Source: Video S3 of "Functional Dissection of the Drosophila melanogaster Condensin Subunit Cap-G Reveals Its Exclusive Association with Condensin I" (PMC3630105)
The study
Condensin complexes help to shape and segregate mitotic chromosomes. The authors tag individual condensin subunits with fluorescent proteins, film them in living fly embryos, and test which proteins Cap-G associates with.

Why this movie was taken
It is one of a set of matching movies, each with a different EGFP-tagged condensin subunit. A living syncytial blastoderm embryo goes through nuclear cycle 12. It co-expresses full-length Cap-G-EGFP, under Cap-G's own genomic regulatory sequences, and the histone variant His2Av-mRFP1, which marks chromatin. Left panel: EGFP fluorescence only (grey). Right panel: merge, with Cap-G-EGFP green and His2Av-mRFP red. Single-plane confocal images were taken every 18 or 20 s (63x oil objective). The printed clock is in min:sec and runs from 00:00 to 13:12; its zero is the start of the movie. No scale bar is visible in the frames seen.

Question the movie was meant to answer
Where is Cap-G-EGFP relative to the nuclei and chromatin at each stage of the nuclear cycle, and does this change over time?

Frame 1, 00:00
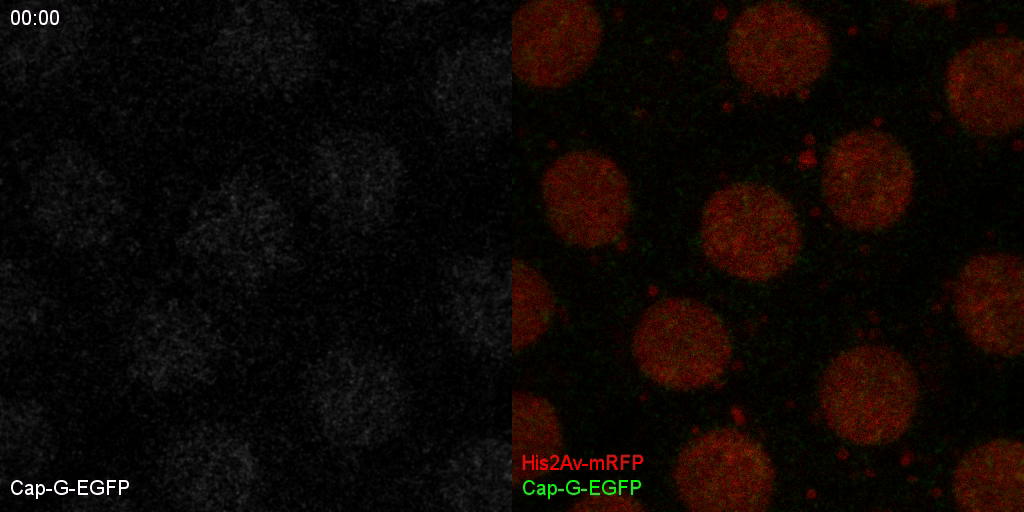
This fly embryo is a syncytium: its nuclei share one cytoplasm just under the surface and divide nearly in step, with no membranes between them. Early cycles rely largely on maternal supplies and alternate S phase and mitosis with scarcely any gap, so each nucleus must turn replicated chromatin into separable chromosomes within minutes. Condensin helps do this. In other work, its SMC2–SMC4 ATPase pair, joined by a kleisin and two HEAT-repeat subunits, of which Cap-G is one, forms and stiffens chromatin loops. The movie asks when Cap-G can reach chromatin and when it concentrates there.

The nuclei are now in interphase: His2Av fills smooth, round nuclei almost evenly, with no condensed chromosomes, so the DNA is decondensed and probably replicating or just finished. Cap-G-EGFP is faint but already somewhat higher inside the nuclei than in the surrounding cytoplasm, so at least part of the pool lies within the nuclei before visible condensation. It is diffuse and grainy there, without clear chromosome-like structures; this signal is too weak to tell free nucleoplasmic protein from loosely bound protein. The small His2Av spots between nuclei are probably histone stored on lipid droplets, known from other fly embryo work, rather than chromatin.

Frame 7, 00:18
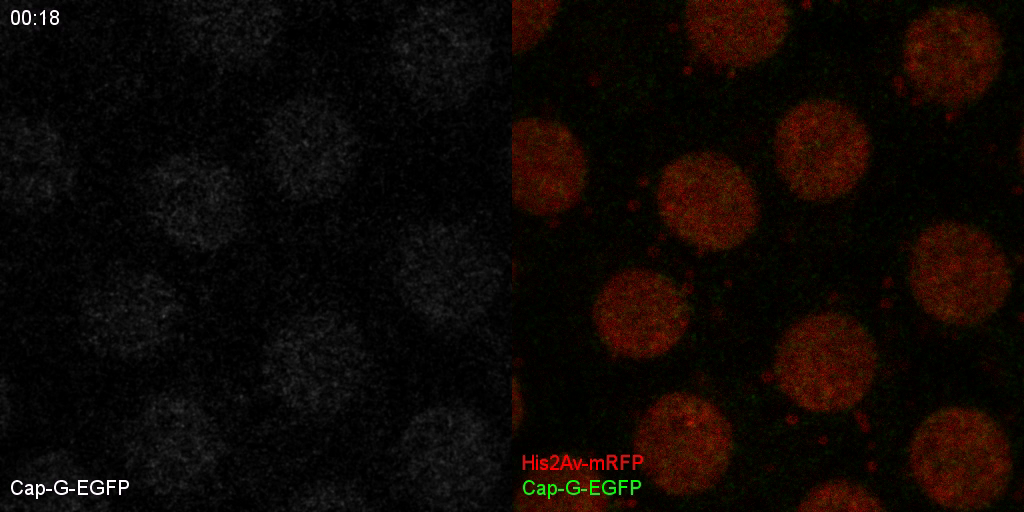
The nuclei remain in interphase: His2Av still fills smooth, round nuclei of unchanged size, and no threads or clumps mark the start of condensation. One nucleus shows a small brighter His2Av patch, perhaps compact heterochromatin passing through the focal plane, but a single patch in one frame is not chromosome condensation.

Cap-G-EGFP stays diffuse and modestly enriched inside the nuclei. Their outlines look slightly clearer than before, but the difference is within the noise, so it does not show new import. The repeat does strengthen the case that some Cap-G is already nuclear before chromatin visibly condenses, though not that it is bound to DNA.

All the nuclei and the His2Av spots between them shifted together, keeping their spacing. That fits bulk movement of the cortical cytoplasm or of the whole embryo, rather than nuclei migrating independently; this view cannot separate the two.

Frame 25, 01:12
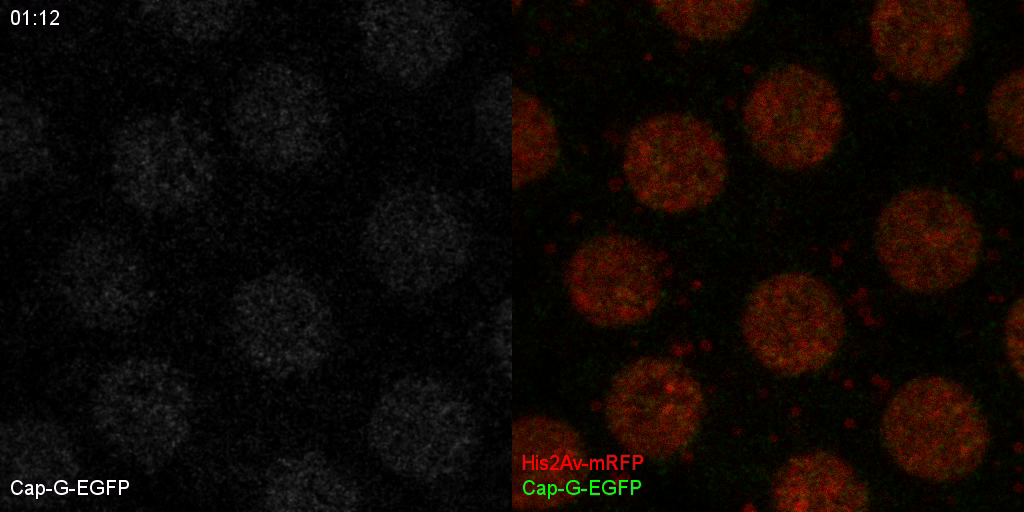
The nuclei are still in interphase, but their chromatin is losing its even distribution: over this minute His2Av grows mottled in most nuclei, with small brighter patches separated by dimmer gaps. The nucleus with the patch noted earlier now holds several, so that patch was probably real compact chromatin rather than noise. Heterochromatin gathering during late S phase is the simplest reading; the first steps of mitotic compaction, or a slight change of focal plane, could look similar. There are no threads, and the nuclei stay round, sharp-edged and about the same size.

Cap-G-EGFP is still spread through the nuclei, but its excess over the cytoplasm has grown by roughly a fifth since the last note while cytoplasmic signal and nuclear size hold nearly steady. His2Av does not brighten with it, so slow import is more likely than better focus. Cap-G does not clearly pick out the His2Av patches. If compaction has begun, it has done so without visible concentration of Cap-G on chromatin; a small bound fraction could be hidden at this signal level.

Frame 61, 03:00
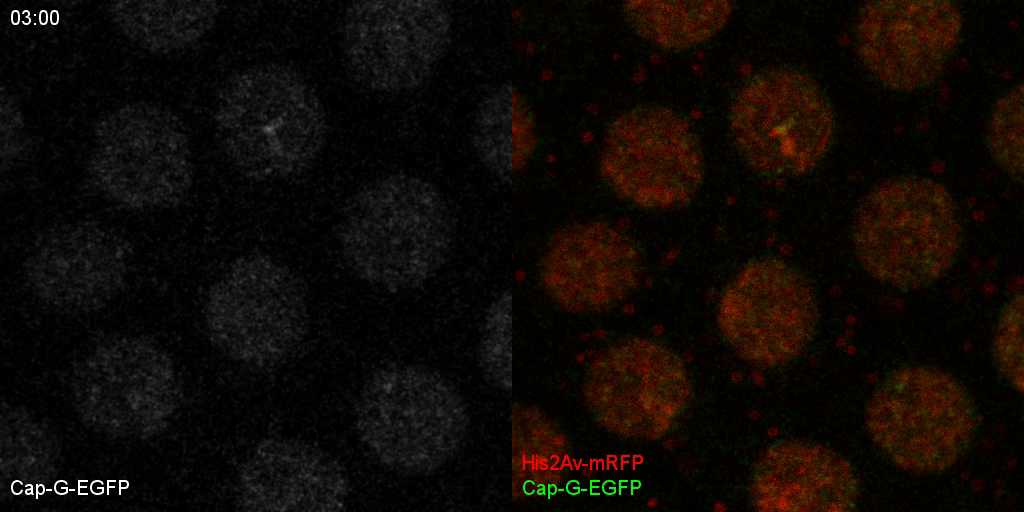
Cap-G has begun to concentrate at one chromatin site while most nuclei remain in interphase. In one nucleus, a compact His2Av patch stands out by 02:06. Cap-G clearly picks out this region at 02:42 and by 03:00 forms a short bright streak, overlapping one end of the patch and extending beside it. This is the first structured Cap-G signal, so Cap-G is probably loading locally, perhaps on satellite-rich heterochromatin; whether other condensin subunits are there too, this movie cannot tell. Because this is a single plane, the site may instead have drifted into focus, so the order in which His2Av and Cap-G appear is not secure. A neighbouring nucleus shows a fainter Cap-G spot.

Elsewhere, Cap-G stays diffuse, but since 01:12 its excess inside nuclei has grown by about a quarter to a third, while cytoplasmic signal dips slightly and nuclear size stays the same. That fits continuing import from the shared cytoplasm rather than nuclear growth or focus. The mottling levels off from about 01:48 without forming threads, and the patches in the nucleus noted earlier have faded, which fits interphase heterochromatin shifting through the focal plane.

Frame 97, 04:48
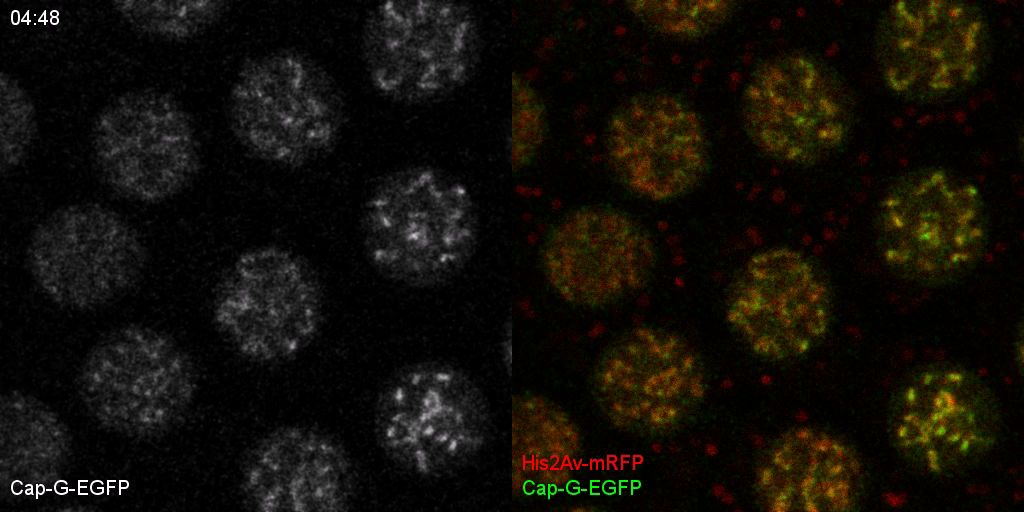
The nuclei are entering prophase, and Cap-G is both entering the nuclei and loading along chromosomes as they condense. In the most advanced nucleus, His2Av gathers into coarse threads by 03:54 with Cap-G modestly enriched on them; by 04:48 these are short, separate rods where Cap-G is much stronger relative to His2Av. Total Cap-G inside each nucleus has doubled or more since 03:00, while cytoplasmic signal falls by about a quarter and overall His2Av holds steady, so import from the cytoplasm supplies this loading. Mitotic phosphorylation probably promotes the binding. These images cannot show whether loading or compaction starts first.

Entry sweeps across the field: neighbours of the leading nucleus form threads within about 20–40 s, while the farthest nucleus is still nearly diffuse at 04:48. This fits a mitotic Cdk1 wave through the shared cytoplasm. Unbound Cap-G still fills a round area around the rods, brighter than the cytoplasm, so the nuclear envelope probably still retains it.

The early Cap-G site persisted until about 04:12, supporting real local loading, yet its nucleus did not lead general condensation.

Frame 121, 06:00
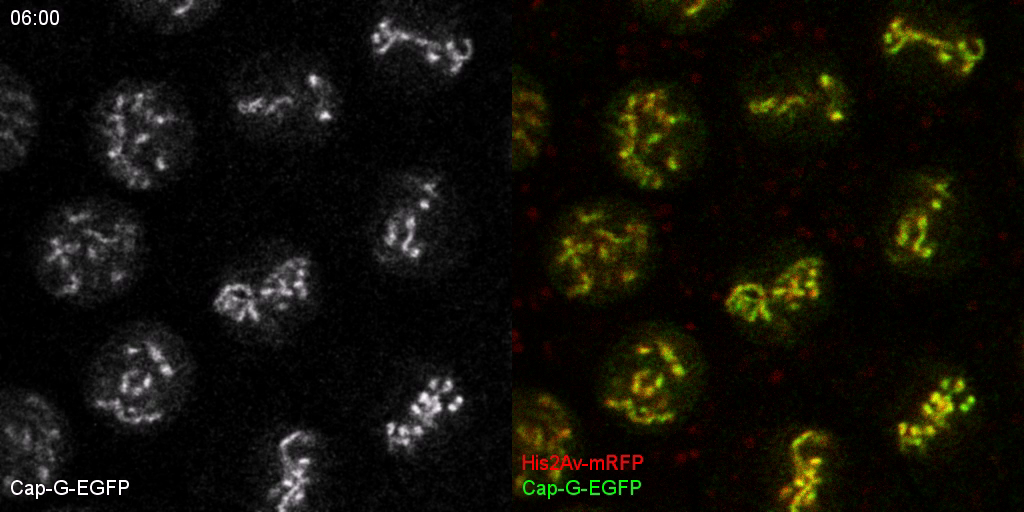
The leading nuclei have passed from prophase into prometaphase, and Cap-G travels with the chromosomes. In the leader, scattered chromosomes gather into a mass by 05:06 and a narrow band by 05:24; further change is slight, so it is nearing a metaphase plate. Unlabelled spindle microtubules are probably moving them. The central nucleus gathers its threads between 05:42 and 06:00, while those farther from the leader still hold threads scattered through a round nucleus, trailing it by over a minute as the mitotic wave spreads.

Cap-G now follows much of each visible chromosome's length, with no obvious restriction to one spot. The short rods at 04:48 may partly have been optical sections through longer chromosomes.

As chromosomes gather, the unbound Cap-G around them fades but a faint haze remains. Loading contributes, since Cap-G on chromosomes keeps rising relative to His2Av. Leakage does too, because the cytoplasm around the leader brightens again from 05:06, while that around the latest nuclei does not. In other work, fly embryo envelopes open mainly at the spindle poles, which could explain this slow loss.

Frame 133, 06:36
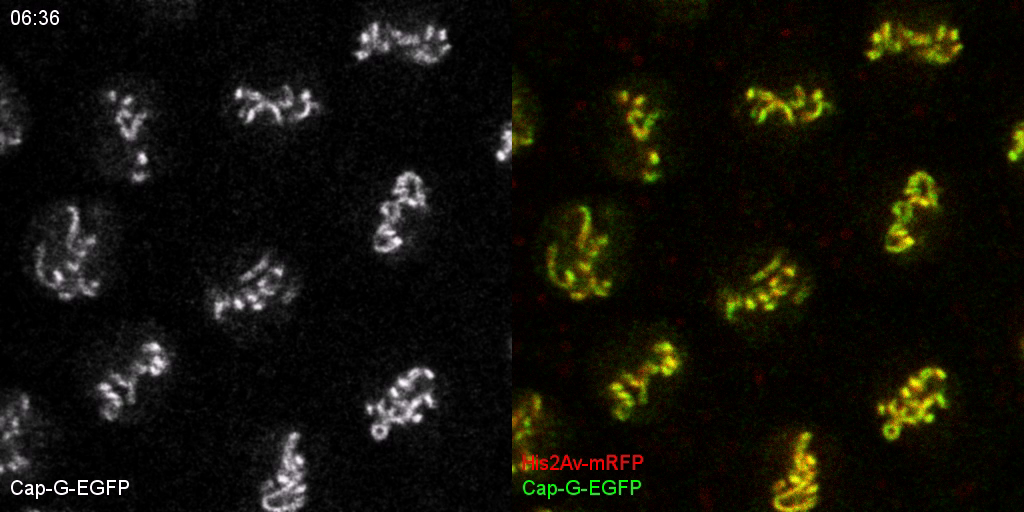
Prometaphase is spreading to the trailing nuclei, whose chromosomes are being drawn together with Cap-G still on them. The nucleus beside the central one gathers its scattered chromosomes into a band by 06:18. The next one out, a round field of threads at 06:00, does so by 06:36, while its neighbour still holds threads in a round nucleus at 06:18 and has only begun to draw them together. Each gathering takes roughly 20–40 s, much faster than the preceding condensation, which fits capture by spindle microtubules, unlabelled here.

The leading nuclei still show separate rods and loops within their bands, so calling the leader close to metaphase was probably premature; alignment continues. Cap-G lines most of each visible chromosome. Some segments look richer in Cap-G relative to His2Av, but chromosome movement between channel exposures could mimic this.

The haze of unbound Cap-G is weakest around the advanced bands and persists in the latest nucleus, so its loss tracks each nucleus's own mitotic progress.

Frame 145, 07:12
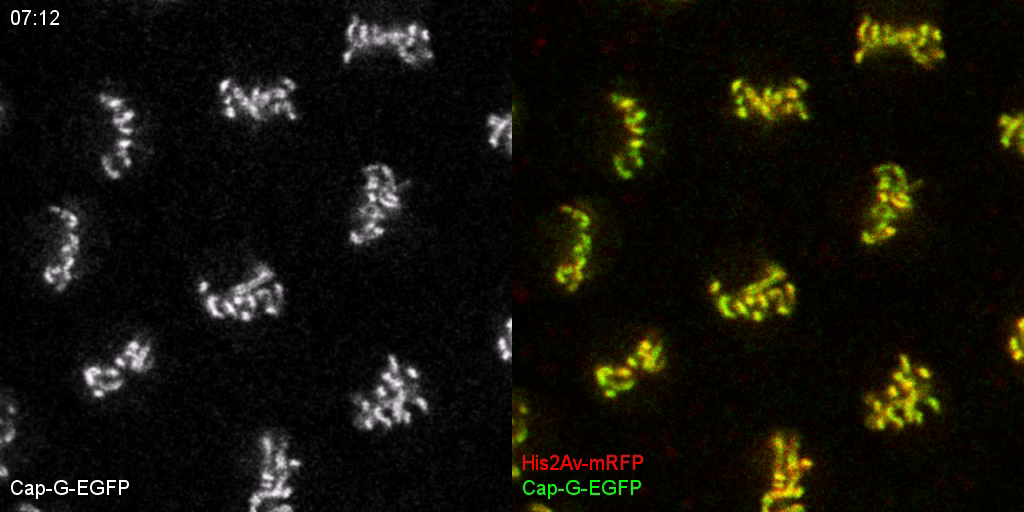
Prometaphase has now reached the last well-framed trailing nucleus. It still held threads in a round nucleus at 06:36, gathered them into a ragged band by 06:54 and tightened them into a thin crescent by 07:12, again in about 20–40 s. Its round haze of unbound Cap-G fades by about a third over the same interval, while the cytoplasm just outside brightens by about half. This supports the link between loss of that pool and each nucleus's own mitotic progress, and suggests that part of it escapes as the envelope opens.

The more advanced nuclei are still rearranging chromosomes within their bands. Short Cap-G-lined rods or arms increasingly project from both faces, and some bands look like an H or bow tie. This fits centromeres held near the spindle equator while arms extend outward, though neither centromeres nor spindles are labelled. No nucleus shows two separated chromatid sets, so anaphase is not yet evident.

Cap-G remains along the visible chromosomes throughout, so condensin is in place before segregation, when it probably helps resolve sister chromatids and resist spindle pulling.

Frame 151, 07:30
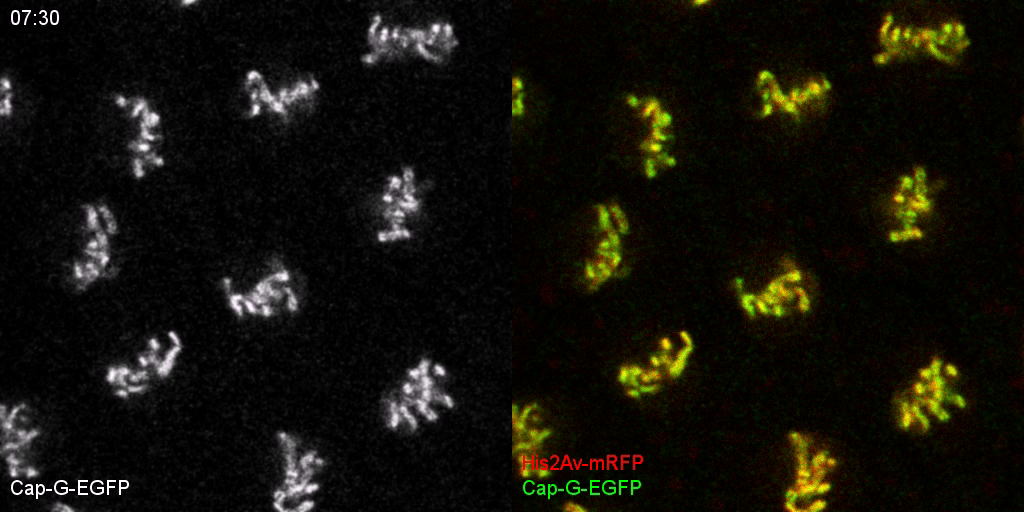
The trailing nuclei are catching up, so the field is converging on late prometaphase or metaphase. Both nuclei that were thin crescents at 07:12 have become broader bands with short Cap-G-lined rods projecting from them, much like their more advanced neighbours. Spindle microtubules are probably still pulling and pushing chromosomes into alignment, though tilt through this single optical section could account for part of the change in shape.

The advanced nuclei keep rearranging without separating. In one, a rod now lies straight across the end of the band, and in another, several arms extend side by side from one face. This suits centromeres held near the equator with arms reaching toward the poles. No chromatin mass has split, so these nuclei are probably waiting for attachment and anaphase onset.

Cap-G still follows the rods along with His2Av, with no clear gain or loss, suggesting that most loading came earlier. The whole array has drifted together again with its spacing kept, which is bulk movement rather than segregation.

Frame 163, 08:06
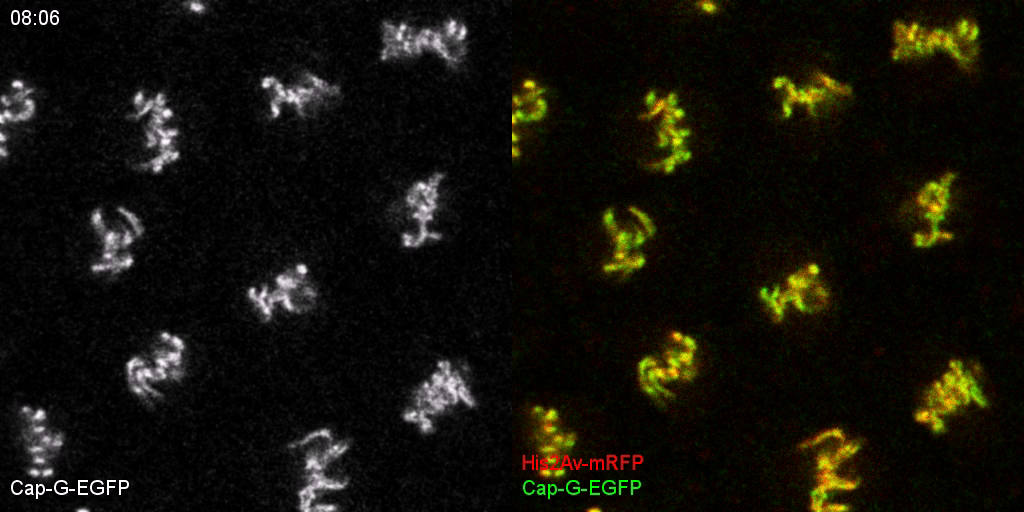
The nuclei remain in late prometaphase or metaphase, holding their sister chromatids together while chromosomes keep shifting within each band. Over these 36 s, the left-hand nucleus opens into a long curved arm at one end and a rod lying across the other. The right-hand nucleus turns its end rod into a fork joined to the main mass by a thin bridge. Spindle forces and arms swinging through this single plane could both do this. No nucleus resolves into two parallel sets moving apart, so splayed arms are not evidence of anaphase; the leader has now held its band for over two and a half minutes.

Cap-G still lines even the long, thin arms, with no clear overall loss. One end of the central nucleus stays relatively Cap-G-rich in all three time points, and other nuclei show such segments on different sides. That makes a uniform channel offset less likely, but local motion or focus could contribute, so uneven Cap-G loading is only possible.

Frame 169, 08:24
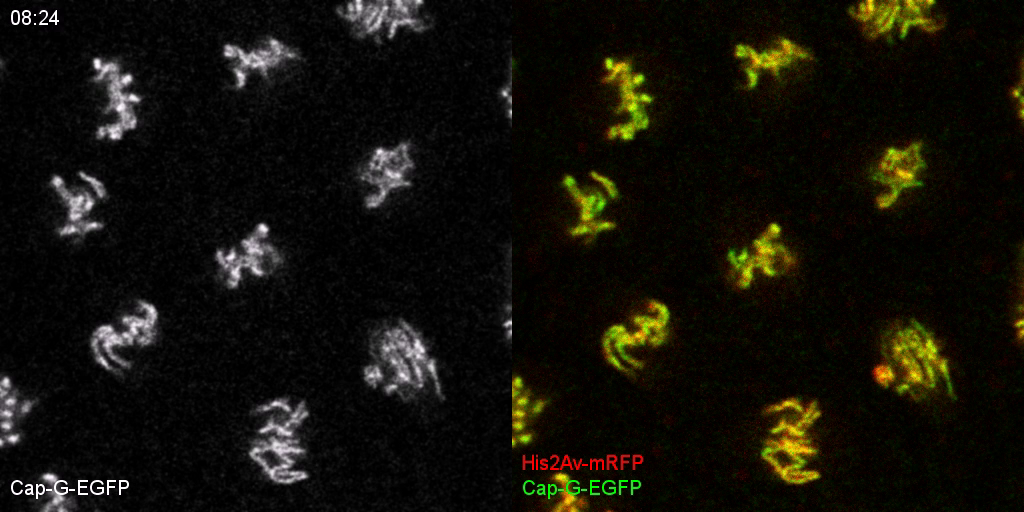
At least two nuclei may be starting anaphase. Beside the central nucleus, the compact band seen at 08:06 has loosened within 18 s into long, roughly parallel threads running across the band's former length, the direction expected of the spindle axis. The bottom nucleus, now fully in view, has a ladder of similar rods lying across its band, and the nucleus at the far upper edge also shows side-by-side rods, though part of it is now out of view. Loss of cohesion would let spindle pulling draw arms out this way, probably after the anaphase-promoting complex triggers separase. Two sister sets are not yet resolved, so tilt through this single plane remains possible.

Cap-G still lines these extended threads, so any onset of separation comes without its wholesale release. One round His2Av-rich body at the first nucleus's edge has relatively little Cap-G; it probably matches the His2Av-rich end of the earlier band, but its identity is unclear.

The central and left-hand nuclei have barely rearranged and still look like late prometaphase or metaphase. The central nucleus keeps its Cap-G-rich end, now forked, modestly strengthening the case for uneven loading.

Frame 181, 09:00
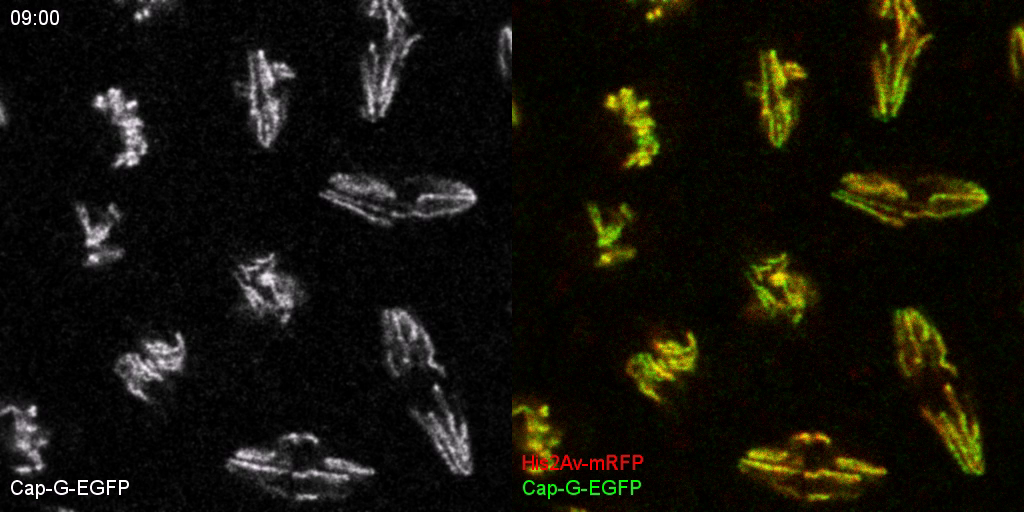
Anaphase is now clear: the nucleus whose threads loosened at 08:24 stretches into a spindle-shaped bundle by 08:42 and resolves into two sister chromatid sets by 09:00, confirming the suspected onset. The bottom nucleus follows from its ladder of rods, and the right-hand one goes from a compact mass to long opposed sets within the same 36 s, though arms still span both midzones. Threads converge at the outer ends and trail inward, as expected if centromeres lead and arms follow, with separase probably having cut cohesin.

The upper nuclei are also elongating, while the left-hand and upper-left nuclei hold their bands and the central one only loosens. Anaphase onset is therefore staggered, as mitotic entry was, probably through a wave of Cdk1 inactivation.

Cap-G stays along the separating chromatids, where it could help clear residual sister linkages and keep arms compact. The leading ends look Cap-G-rich relative to His2Av, suggesting centromeric enrichment. In the first separated pair, Cap-G is also displaced slightly outward in both sisters, as fast poleward movement between channel exposures would do; realigning the channels leaves the leading ends richer, so motion is probably only part of the cause. The round His2Av-rich body is no longer distinct, so its identity remains unresolved.

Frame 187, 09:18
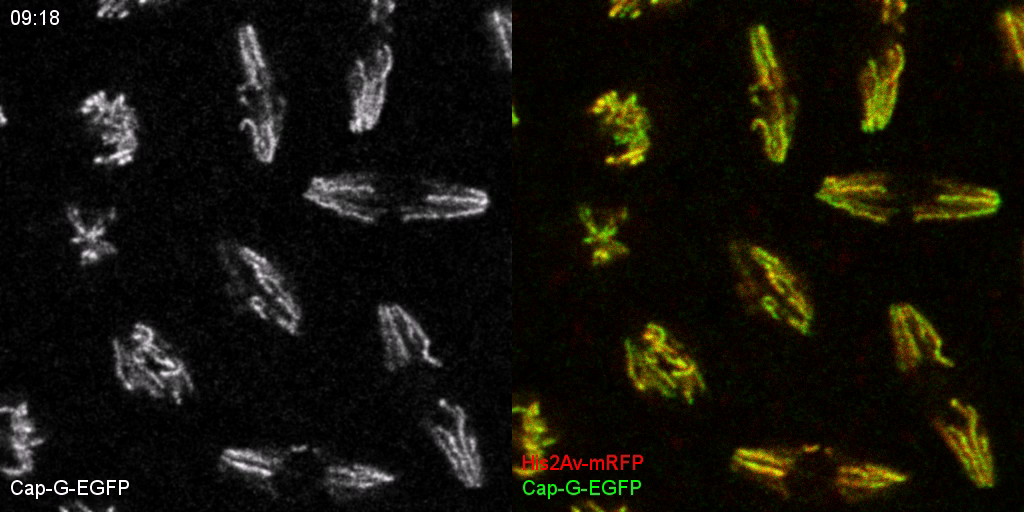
Anaphase is spreading inward as the earlier nuclei clear their midzones. The right-hand and bottom nuclei, whose arms still spanned the middle at 09:00, now show two largely separate chromatid sets, with only a small remnant between the bottom pair. The central nucleus goes from a loosened mass to an elongated bundle within 18 s, and its lower-left neighbour loosens into long threads, probably the next to go. The left-hand and upper-left nuclei remain clustered, so onset is still staggered.

In the upper nucleus, the main bundles draw apart while curled arms trail between them. Long arms are probably being reeled in behind their centromeres; tangled sisters could also delay them, but no persistent bridge is evident.

Cap-G still lines even these last trailing arms and the bottom remnant, so condensin remains in place while sister linkages are being cleared. Most outer tips are Cap-G-rich relative to His2Av at both poles, and the remnant is relatively Cap-G-poor. Cap-G is displaced outward in opposite directions in sister sets, so movement between channel exposures contributes. Realigning the channels leaves outer ends richer, by roughly a third in the clearest pairs, so a real gradient along the arms is likely, but without a centromere marker its cause is unproven.

